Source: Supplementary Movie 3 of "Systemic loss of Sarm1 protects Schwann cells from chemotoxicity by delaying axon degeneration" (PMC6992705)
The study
The authors cut sensory axons of the lateral line with an ultraviolet laser in living, anaesthetised zebrafish larvae, film the response of the axons and surrounding cells, and test the parts played by the protein Sarm1 and by Schwann cells (glia).

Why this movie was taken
It is one of three matching recordings of macrophages at a nerve wound, in wild type, in a Sarm1 mutant and in an Erbb2 mutant. This is the Erbb2 mutant, 4 days post-fertilization; loss of Erbb2 impairs Schwann-cell migration along these axons, leaving the nerve without its normal glia. Red is mCherry in lateral-line sensory neurons and their axons (SILL:mCherry); green is membrane-targeted EGFP in macrophages (Mfap4 promoter). Single panel; proximal to the cut is on the left, distal on the right. One image every 5 min for 13 h; the delay between the cut and the first frame is not stated. No clock or scale bar is visible in the first and last frames.

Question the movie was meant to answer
How do macrophages behave around a cut nerve, and what becomes of the axons, when Schwann cells are missing?

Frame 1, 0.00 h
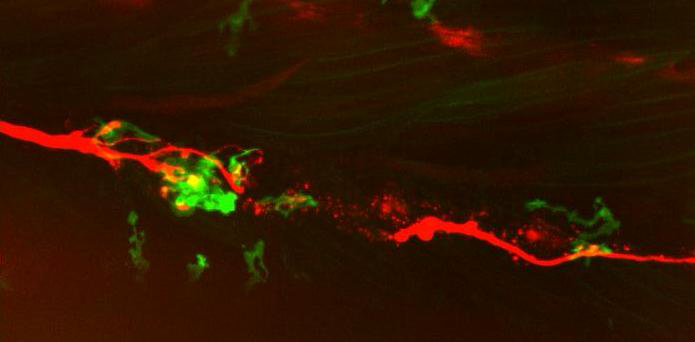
Lateral-line sensory neurons keep their cell bodies in a ganglion near the head and send bundled axons along the flank to the hair-cell organs. Normally Schwann cells ensheathe and support these axons; in this Erbb2 mutant they should be largely absent, leaving axons and macrophages to respond to the cut without them. Severed distal axons, cut off from their cell bodies, usually persist for a lag period, then fragment through the Sarm1-dependent program (Wallerian degeneration). Phagocytes clear the remains, and the proximal stump can regrow. The movie tests how clearance, degeneration and regrowth proceed without glia.

The nerve is already divided, with mCherry-positive axon fragments scattered across the gap. The distal segment is still continuous, with a swollen, beaded cut end, so it is probably still in its lag phase. The proximal stump has splayed into several strands, some very fine; these could be early sprouts or frayed axons. Macrophages have already reached the injury without a normal glial sheath: a dense cluster sits against the stump, one lies among the debris and another touches the distal axons. Rounded mCherry bodies within the cluster suggest engulfed axon material, although overlap in depth could look similar. Dimmer, branched macrophages nearby may be patrolling or approaching.

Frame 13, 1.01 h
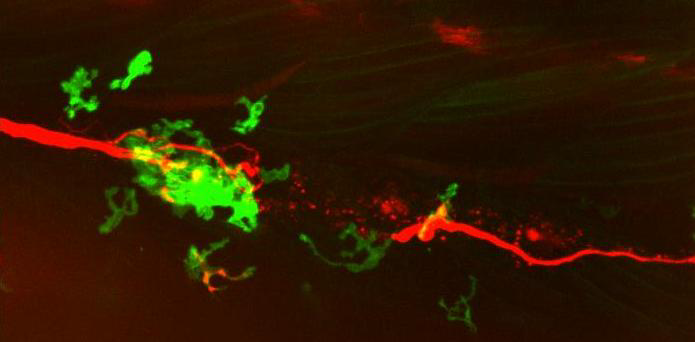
Macrophages keep gathering at the proximal stump, where the cluster enlarges and spreads back along the frayed axons. This recruitment does not require a normal glial sheath, and cues from damaged axons or tissue probably drive it. One macrophage leaves the underside of the cluster between about 0.7 and 0.85 h with mCherry material inside it; because the cargo travels with the cell, this strengthens the case for engulfment over overlap in depth.

The macrophage first seen on the distal axons swings off their ventral side at 0.17 h with two mCherry bodies inside it, so uptake has already happened on the distal side too. By 0.25 h a macrophage, probably the same one, lies on the axons nearer the cut; it reaches the cut end by 0.34 h, spreads there, then tightens around the swollen region. The end is slimmer by 1 h, perhaps because swellings were trimmed or reshaped. Other macrophages come and go within minutes, and much gap debris remains, so clearance is patchy.

The distal axons remain continuous, consistent with the lag phase. The proximal strands bend and curl into a knot at their tip without crossing the gap, so remodelling has not yet become regrowth.

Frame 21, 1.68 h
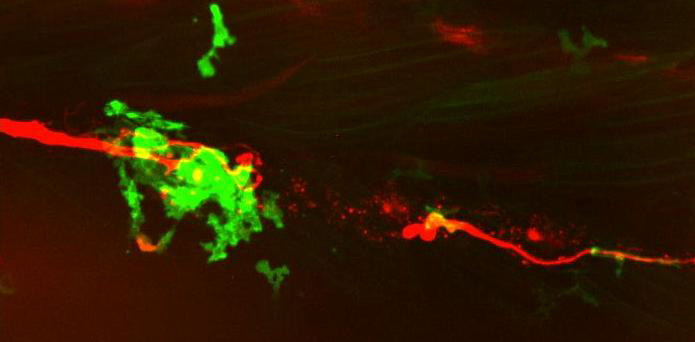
Macrophages continue to converge on the proximal stump, now from several directions. A bright cell from the dorsal side reaches the upper axon strand and merges with the cluster by 1.43 h. Another makes a round trip: a bright process pokes from the stump tip at 1.09 h, a bright cell is free in the gap at 1.17 h, reaches far into the debris by 1.26 h and is back at the tip by 1.43 h, leaving most debris behind. It probably set out from the cluster, so local stump cues may outweigh those from scattered fragments. Round, membrane-bounded vacuoles appear beside the upper strand at 1.26–1.43 h, then are no longer distinct; they contain little obvious mCherry, so they could be macropinosomes or phagosomes with faint cargo. The mCherry-laden macrophage stays near the cluster, still carrying its load.

Distally, a macrophage contacts the axons by 1.26 h, flattens and travels along them away from the cut. It could be surveying the membrane, since the axons beneath stay continuous. Another remains at the cut end, now rounded into bulbs again, so its earlier slimming was more likely reshaping than trimming. The proximal strands stay knotted, without regrowth across the gap.

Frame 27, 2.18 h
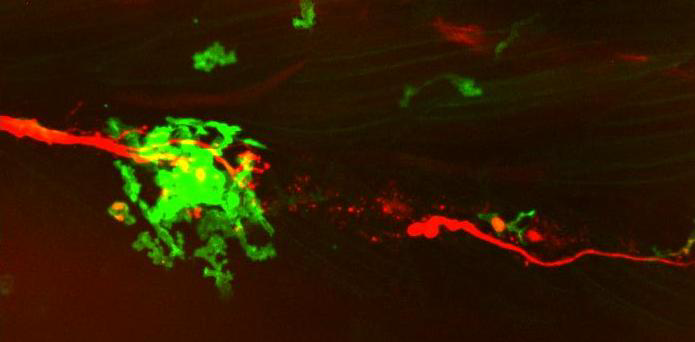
Macrophages keep accumulating at the proximal stump. A bright cell descends from the dorsal side and reaches the upper strand by about 2.0 h, another is in position to follow, and dimmer cells fill in ventrally, so recruitment has not saturated. The laden cell below the cluster stretches, holds its mCherry in two pieces at 1.93 h, then rounds up. Its cargo may be repacking or dividing between phagosomes, with no clear sign yet of digestion.

The macrophage at the distal cut end crawls along the axons away from the cut, then detaches by 2.18 h carrying a round mCherry body and extending branches toward a nearby debris clump. When it took up this cargo is uncertain: it may be the cell that already held mCherry when it swung off the distal axons at 0.17 h, so its load need not have been trimmed from the cut end. The uncovered end is a blunt bulb and the axons behind it remain continuous, so contact has not visibly triggered fragmentation. The proximal knot shifts slightly but sends no lasting growth across the gap.

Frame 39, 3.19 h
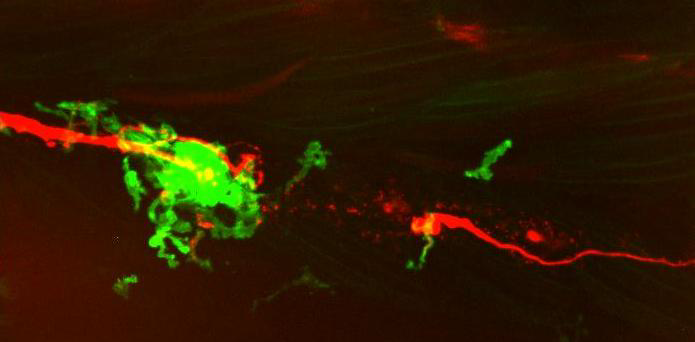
Macrophages at the proximal stump are now turning over as well as accumulating. The bright dorsal cell joins the cluster by about 2.5 h, but loose cells along the ventral edge come and go and the core becomes more compact, so net recruitment may be slowing. By 3.19 h some macrophages line the dorsal side of the intact nerve farther from the cut, perhaps surveying it or arriving along it.

The mCherry-laden macrophage below the cluster stretches at 2.52 h, crawls away and appears near the proximal edge of the field at 2.85 h, still loaded, before disappearing from view. Some axon debris is therefore probably exported inside cells rather than digested at the wound.

The laden distal macrophage leaves the neighbouring debris clump uneaten. It sends a long process toward the cut end at 2.52 h and follows it onto the axons just behind the bulb by 2.60 h. At 2.94 h it has stepped off dorsally with its cargo, but it turns back and covers the terminal bulb itself by 3.10 h, apparently drawn to that end. The distal axons remain continuous, consistent with the lag phase, and the proximal strands rearrange within their knot without bridging the gap.

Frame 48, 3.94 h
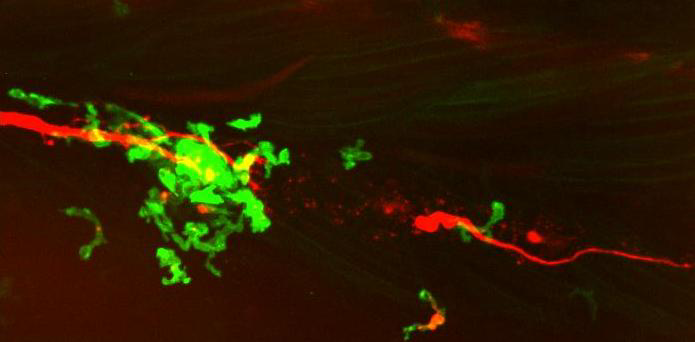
Macrophages are now carrying axon material away from the wound at both ends. The laden distal macrophage leaves the terminal bulb by 3.35 h and crawls ventrally with its mCherry cargo, which appears as two lobes by 3.52 h and is still bright at 3.94 h. The bulb it leaves is intact, so that contact removed little of it, if anything. A second, dimmer cell with mCherry inside slips out from below the proximal cluster at 3.35 h and soon fades from view. Together these cells strengthen the case for export of debris.

The proximal cluster is loosening rather than compacting: its dense core opens and individual cells become distinct, probably as crowded phagocytes disperse. One spreads over the axon knot from 3.69 h and could be engulfing or just probing it.

Distally, a dorsal macrophage descends and contacts the axons behind the bulb, again bypassing the debris clump. Those axons stay continuous, and no proximal strand bridges the gap.

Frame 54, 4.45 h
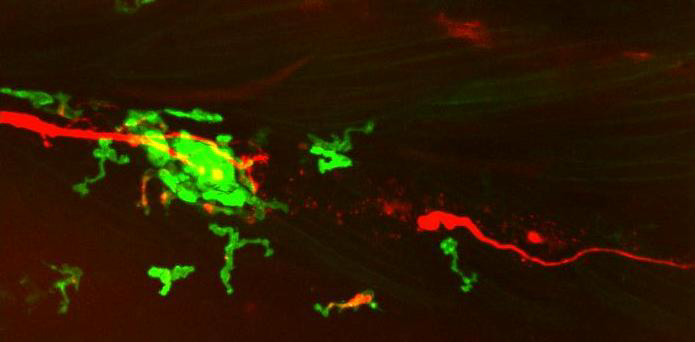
Macrophages at the proximal stump are separating into a settled core and a mobile fringe. Dimmer ventral cells pull free and extend branches, some holding specks of mCherry, while bright cells remain packed along the axon strands. The loosening noted earlier was therefore mainly at the periphery, not the core dispersing.

The macrophage covering the axon knot has withdrawn by 4.19 h, leaving a prominent branched knot, so it was probably probing rather than consuming much of it. A cell beside the knot moves into the gap and meets another there by 4.11 h; both linger near debris without obvious uptake.

Distally, the visiting macrophage slides beneath the axons toward the bulb, then detaches by 4.45 h without obvious cargo. The laden cell below turns proximally, its mCherry stretching and regathering as it crawls. Persistent mCherry does not exclude digestion, because this protein resists acid and proteases. The distal axons stay continuous, consistent with the lag phase.

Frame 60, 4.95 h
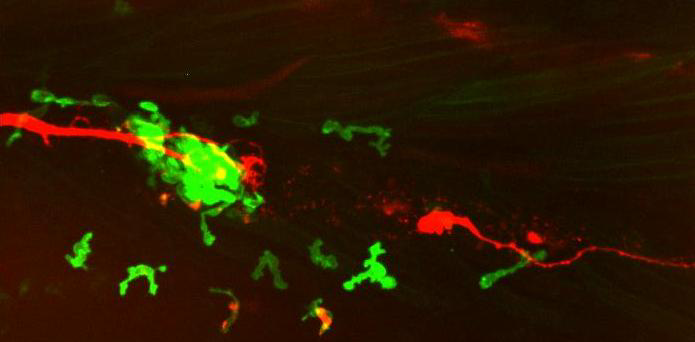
The severed distal axons appear to be leaving their lag phase. By 4.86 h, small swellings dot the previously smooth bundle, and by 4.95 h it is thinner and beaded along most of its visible length, though not yet clearly broken. This pattern is typical of axons nearing fragmentation, when Sarm1-driven NAD⁺ loss and calcium entry probably disrupt the cytoskeleton. A macrophage reaches back toward these axons at about the same time, but beading extends well beyond its contact, favouring an axon-intrinsic program over local attack.

Proximally, peripheral macrophages now disperse ventrally while the core holds. One carries mCherry away from beneath the cluster from 4.61 h, adding to the evidence for export, and two dimmer cells follow through the ventral gap. Traffic runs both ways, since a branched ventral cell rejoins the cluster. A bright macrophage crosses the debris field in about 15 min without obvious cargo, so passage alone does not trigger uptake. The axon knot extends fine loops, but none bridges the gap.

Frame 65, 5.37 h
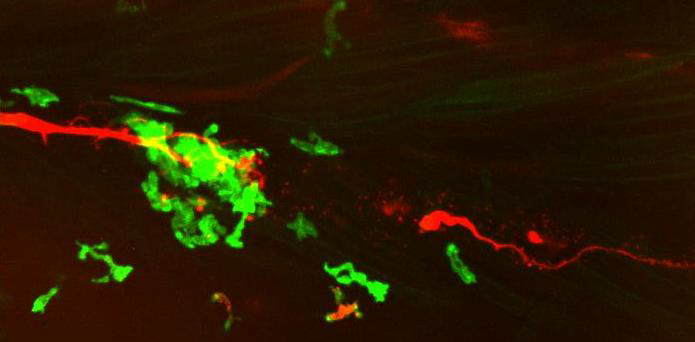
Macrophages in the proximal cluster's ventral part go from packed to spread within about 10 min. From 5.12 h they unfold into branched cells and loops around mCherry-positive bodies beneath the stump, while the core stays on the axon strands. The bodies remain in place but become more closely surrounded, which suggests active handling of debris, though some may already have been inside dim phagocytes. A dorsal cell also extends from the cluster and appears to separate by 5.28 h, so exchange continues. By 5.37 h macrophage membrane overlaps the axon knot, which looks more broken up; engulfment is possible, but overlap could mask intact loops.

The distal terminal bulb becomes lobed, tapers, then rounds into a smaller end with no macrophage on it, favouring axon-intrinsic remodelling. The macrophage touching the axons behind it withdraws by 5.28 h without obvious cargo. Beading persists, most clearly farther from the cut, but the axons remain continuous: my suggestion that the lag phase was ending is still unconfirmed.

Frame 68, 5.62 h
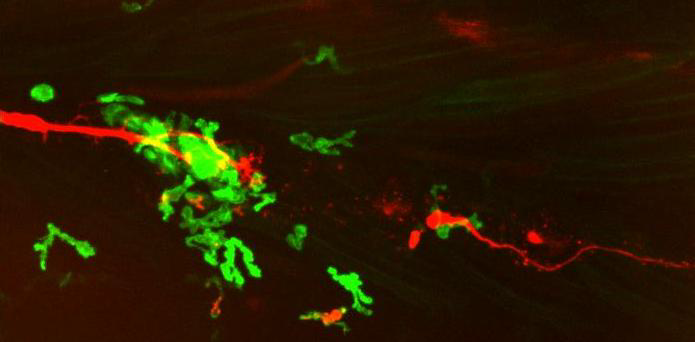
The severed distal stump sheds a piece of axon. Between 5.45 and 5.54 h a round mCherry body separates from the tip of the terminal bulb, then elongates and shifts slightly ventrally by 5.62 h. A macrophage reaches the axons just before this and then spreads around them behind the tip, but shows no clear hold on the fragment. It may have helped pull the piece off, though pinching by the axon itself would look similar. The axons behind the bulb remain continuous, so this is loss at the tip rather than fragmentation along their length.

At the proximal stump, a bright macrophage pulls away ventrally without obvious cargo and forks, while dimmer neighbours lengthen and spread. The axon knot, uncovered at 5.45 h, still has looped structure, so its broken appearance at 5.37 h was largely masking. One mCherry body beneath the stump is left bare at 5.54 h, then touched again by a macrophage extending from the core; that debris had probably been surrounded but not swallowed.

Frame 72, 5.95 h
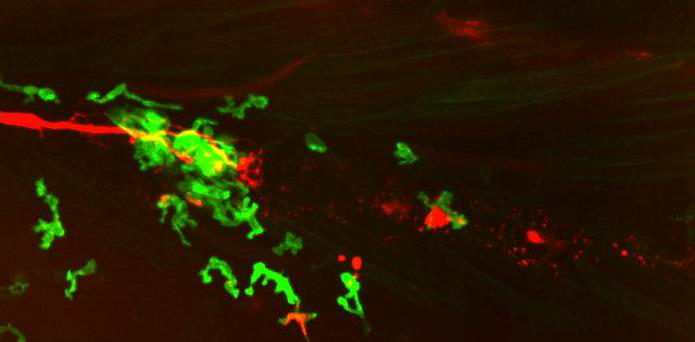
The severed distal axons now fragment, ending their lag phase. At 5.70 h the stretch farthest from the cut is already a string of dots while the part nearer the bulb is still continuous. By 5.79 h the rest has broken up too, so disintegration appears to sweep toward the cut within minutes. The only macrophage touching these axons covers a short stretch behind the bulb, which points to an axon-intrinsic program, probably Sarm1-driven NAD⁺ collapse and calcium-dependent proteolysis. It evidently does not need a normal glial sheath; elsewhere, removing Schwann cells left the timing of lateral-line axon fragmentation unchanged (PMC3780720). The bulb survives as a rounded remnant held by that macrophage, while the new fragments are mostly unattended.

The attached proximal nerve stays continuous but is not unchanged: near the stump it has narrowed to about half its starting width, so it may be losing axons or cytoplasm.

The piece shed earlier travels proximally and ventrally and resolves into two rounded bodies. I had considered simple pinching, but this movement suggests that a phagocyte with little or no visible EGFP is carrying it.

Bright macrophages continue to leave the proximal cluster ventrally, and the bare knot still does not regrow across the gap.

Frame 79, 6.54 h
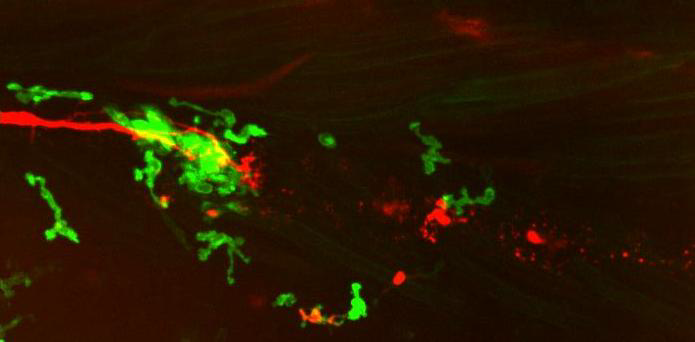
The fragmented distal axons are not cleared promptly. Beyond the bulb, mCherry-positive dots still line the old axon track with no bright macrophage on them, so fragmentation alone has not yet drawn phagocytes there. The bulb remnant now disintegrates too: its rounded mass is already irregular with small satellite pieces by 6.12 h, is clearly lobed by 6.29 h and has ragged pieces by 6.54 h. Its macrophage stretches away distally but keeps one end on it, so delayed intrinsic breakdown, pulling or piecemeal uptake are all possible.

The two shed bodies become one by 6.04 h, then move distally and ventrally. Faint EGFP-positive processes trail from the body from about 6.1 h and are clearest at 6.46–6.54 h, which strengthens the case for a dim phagocyte carrying it.

At the proximal stump, ventral macrophages keep peeling off and the cluster shrinks toward its core. The mCherry bodies beneath it are uncovered but stay put; faint membrane around one at 6.46 h suggests a dim phagocyte already holds it, and a macrophage reaches another by 6.54 h. The knot still sends nothing across the gap.

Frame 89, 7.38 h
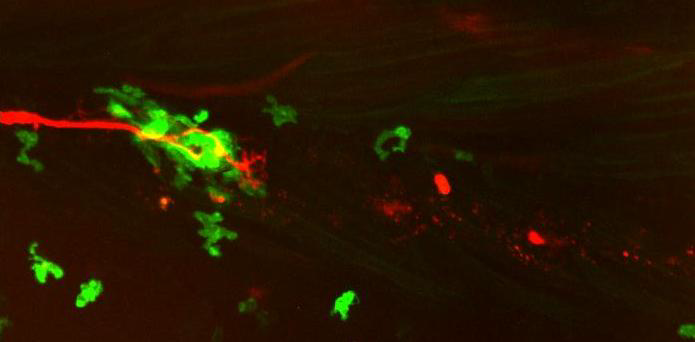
The remains of the distal bulb are now collected and packed without a bright macrophage on them. Its macrophage lets go by 6.71 h without obvious cargo, while the shed mCherry body, with a faint EGFP-positive process reaching ahead of it, returns to the remnant and is no longer separate by 6.79 h. The ragged pieces round up, form separate bodies by 7.05 h, regroup by 7.21 h, and by 7.38 h make one smooth oval shifted dorsally. This coordinated return and movement strongly suggests that a phagocyte with little EGFP, probably the shed body's carrier, is engulfing the rest; it could be a weakly expressing macrophage or a neutrophil. The dots along the old axon track remain largely unattended.

The laden ventral macrophage leaves the field by 7.38 h, extending the evidence for export. Proximally, macrophages still disperse ventrally: one leaves an mCherry body by 6.71 h, and another passes beside it at 6.96 h without taking it. The core stays wrapped around the strands, and the knot rearranges its loops without crossing the gap.

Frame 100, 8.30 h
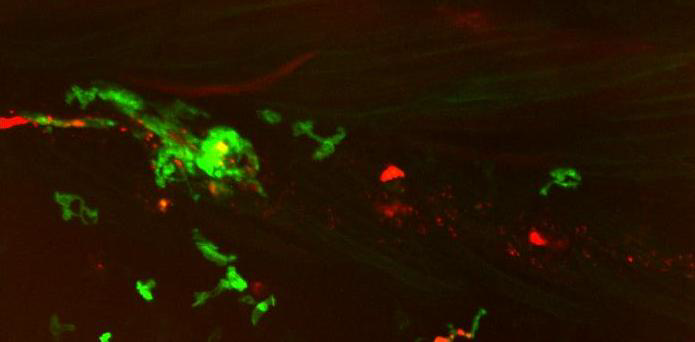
The proximal stump, presumably still attached to its cell bodies, now degenerates too. The knot breaks into pieces amid macrophage membrane by 7.55 h and is lost as a distinct structure by 7.72 h. The strands under the cluster turn beaded by 7.97 h, and within the next 5 min most of the visible nerve becomes a string of fragments, leaving a thick remnant near the proximal edge. Breakdown therefore runs from the cut toward the cell bodies, in axons that had been thinning for hours, so the earlier contrast with an intact proximal nerve was only temporary.

Missing glial support may have left these neurons vulnerable: in other work, cutting lateral-line axons raised neuron death in erbb2 mutants but not in wild type (PMC4457030). Death of the cell bodies, Sarm1 or another self-destruction route could each explain this loss. A macrophage crawls proximally along the nerve at 7.88–7.97 h, just before that stretch fragments, so a macrophage contribution or sensing of failing axons is possible. The cluster now surrounds much of the wreckage, its core holding bright mCherry.

The packed distal remnant travels proximally until about 8.1 h, then turns back, further supporting a dim phagocyte carrier. An mCherry-laden macrophage also enters from the ventral edge at 8.30 h, so cells that carry debris away may return.

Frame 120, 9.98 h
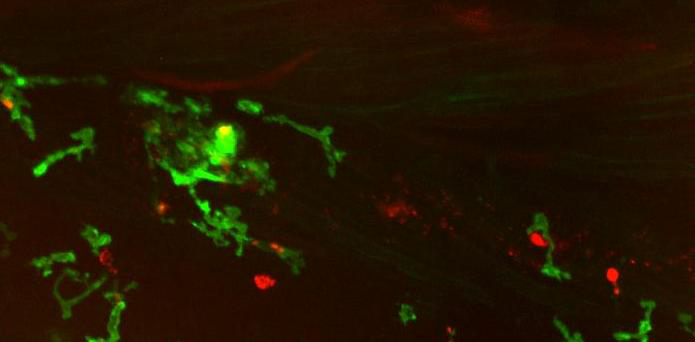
Macrophages finish off the visible proximal nerve. At 8.55 h several cover its thick remnant as it breaks up. It shrinks toward the field edge, and by 9.98 h little is left there except mCherry inside or overlapping a macrophage. Axon self-destruction followed by uptake would explain this, though breakdown and engulfment now coincide too closely to separate. No regrowth is visible.

The cluster loosens as fragments beneath it dwindle. Its rounded core cell keeps bright mCherry, and another macrophage stretches ventrally with mCherry pieces by 9.98 h. An mCherry body well ventral of the cluster, until now a faint haze, brightens and sharpens by about 9.1 h while macrophages press against it at 8.55–8.89 h and again at 9.23 and 9.48 h; material may be accumulating there in a cell without EGFP, or rising into view. A laden macrophage re-enters from the ventral edge at 8.72–9.06 h, so export is not strictly one-way.

The packed distal remnant splits into two bodies by 8.89 h, rejoins, and travels far along the old distal track, again implying a motile phagocyte with little visible EGFP. A dorsal macrophage reaches a different, long-stationary mCherry body by 9.73 h and spreads over it, so distal debris is now attracting attention. Track dots thin out without bright macrophages; dim phagocytes or skin cells may be clearing them.

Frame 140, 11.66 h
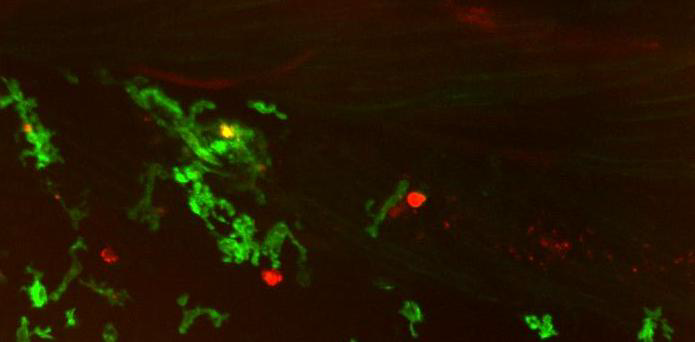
Macrophages have shifted from stripping axons to processing and sampling what is left. The ventrally stretched cell carries its mCherry away from the cluster and is gone by 11.07 h, another probable export. The rounded core cell flattens but keeps its bright cargo, while fragments around it dwindle. Neighbouring macrophages, with a loopy, vacuole-like texture suggesting active uptake, stretch ventrally and touch by 11.15–11.41 h the ventral mCherry body that brightened earlier, without visibly removing it.

Distally, the dorsal macrophage has abandoned its debris body by 10.23 h, so that visit was inspection rather than clearance. Yet this body, fixed in place since the start, begins to move by 10.82 h with no bright macrophage on it, so an EGFP-poor phagocyte has probably picked it up. The earlier presumed carrier turns back toward it; by 11.07 h only one bright body remains, lying between their last positions, so the two loads may have merged, though one could have been carried out of view. The remaining body crosses to the gap's debris clump by 11.57 h, where a macrophage from the dorsal side has also arrived. The clump is dimmer, but it was already fading before either reached it. Track fragments persist, and no axon regrows, probably because the neurons' visible proximal axons are gone.

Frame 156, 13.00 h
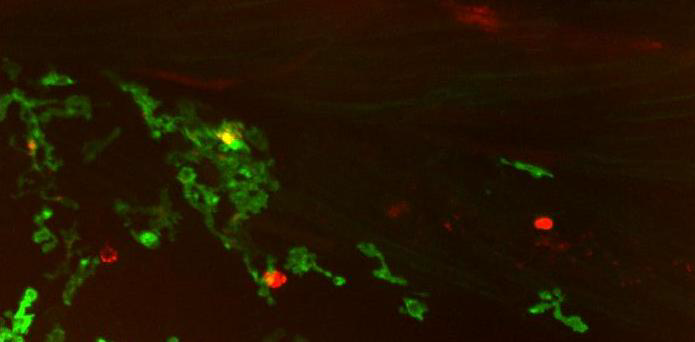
Macrophages and other phagocytes are still clearing the wound as the recording ends, with no visible axon regrowth. The core macrophage still holds bright mCherry, consistent with slow digestion or with mCherry outlasting its digested cargo. A neighbour sends a long process ventrally to the repeatedly visited ventral mCherry body and overlaps it at 13.00 h, but the body is still whole, as after earlier contacts, so this may be inspection or the start of uptake. A more proximal, ring-like body is overlapped by a macrophage at 12.08 h, then left in place.

Distally, the macrophage at the gap's debris clump backs off by 11.91 h, and a faint clump remains, so its visit did not complete clearance. The bright packed body lingers there, becomes two-lobed at 12.33 h, then travels quickly along the old track and rounds up again. Its reshaping and directed travel again favour a motile, EGFP-poor carrier. Track fragments fade even before it arrives, without bright macrophages on them. Dim phagocytes or skin cells probably contribute; bleaching alone fits poorly because the packed body stays bright.

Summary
Lateral-line axons depend on their cell bodies; once cut off, they normally persist for a lag, then self-destruct, and phagocytes clear the remains. Here macrophages had reached the cut nerve by 0.00 h. Their cluster at the proximal stump grew until about 2 h, held near its peak until about 3.8 h, then shrank as cells left its edges, some carrying mCherry-positive cargo. Distal axons stayed continuous but became thinner and beaded at 4.86–5.03 h, shed a piece at the tip around 5.5 h, and fragmented at 5.70–5.79 h, with breakdown sweeping toward the cut. At that moment one macrophage touched them, covering a short stretch, which favours an axon-intrinsic program. The distal bulb broke up later and was packed into one body by 7.38 h.

The proximal axons thinned over hours, then degenerated too. Their knotted tip was lost by 7.72 h, most of the visible nerve fragmented at about 8.05 h, and little remained by 9.98 h. At 13.00 h macrophages still held or contacted debris, and no axon had regrown across the gap.

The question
Partly answered. Macrophages still arrive, cluster, probe axons and apparently engulf and carry off debris when normal glia should be missing (0.17, 2.52–2.85 and 3.35–3.94 h), though a laden cell also enters from the edge (8.30 and 8.72–9.06 h). They favour the proximal stump, and most contacts remove nothing visible. Distal axons fragment at 5.70–5.79 h, mostly without macrophage contact; proximal axons follow at 7.55–8.05 h amid macrophages, so their role there is unresolved. In the matching recordings the visible proximal nerve stays continuous for 13 h in wild type and in the Sarm1 mutant; distal axons break up in wild type but stay continuous in the Sarm1 mutant. Each is a single animal, so this suggests rather than proves what glial loss changes. Regrowth is absent through 13.00 h, which alone is not abnormal: wild-type axons have been reported to restart within 24 h (PMC4457030). Schwann cells are unlabelled, and the unknown delay after cutting means the true lag cannot be measured.

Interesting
1. The proximal axons degenerate from the cut toward the cell bodies, about two hours after the distal ones. Neuron death is a good candidate, since cutting raised it in erbb2 mutants elsewhere (PMC4457030); imaging damage or macrophage attack could also explain this. The loss is certain; its cause is not. Image the ganglion and uncut nerves in the same mutants, deplete macrophages, and test Erbb2/Sarm1 double mutants.

2. The packed distal remnant splits, rejoins and travels both ways along the old track with little visible EGFP, and a debris body that had lain still from the start begins moving at 10.82 h in the same way. A neutrophil or weakly expressing macrophage probably carries them; I am fairly confident of a cellular carrier, unsure of its identity. Add a neutrophil reporter and a second macrophage marker.

3. Macrophages crowd the proximal stump while distal fragments and gap debris are largely bypassed. Local stump signals may outweigh debris signals, although EGFP-poor phagocytes or skin cells could hide distal clearance. The bias is clear here but comes from one animal. Measure visits and uptake across animals, with phosphatidylserine and skin-cell reporters.

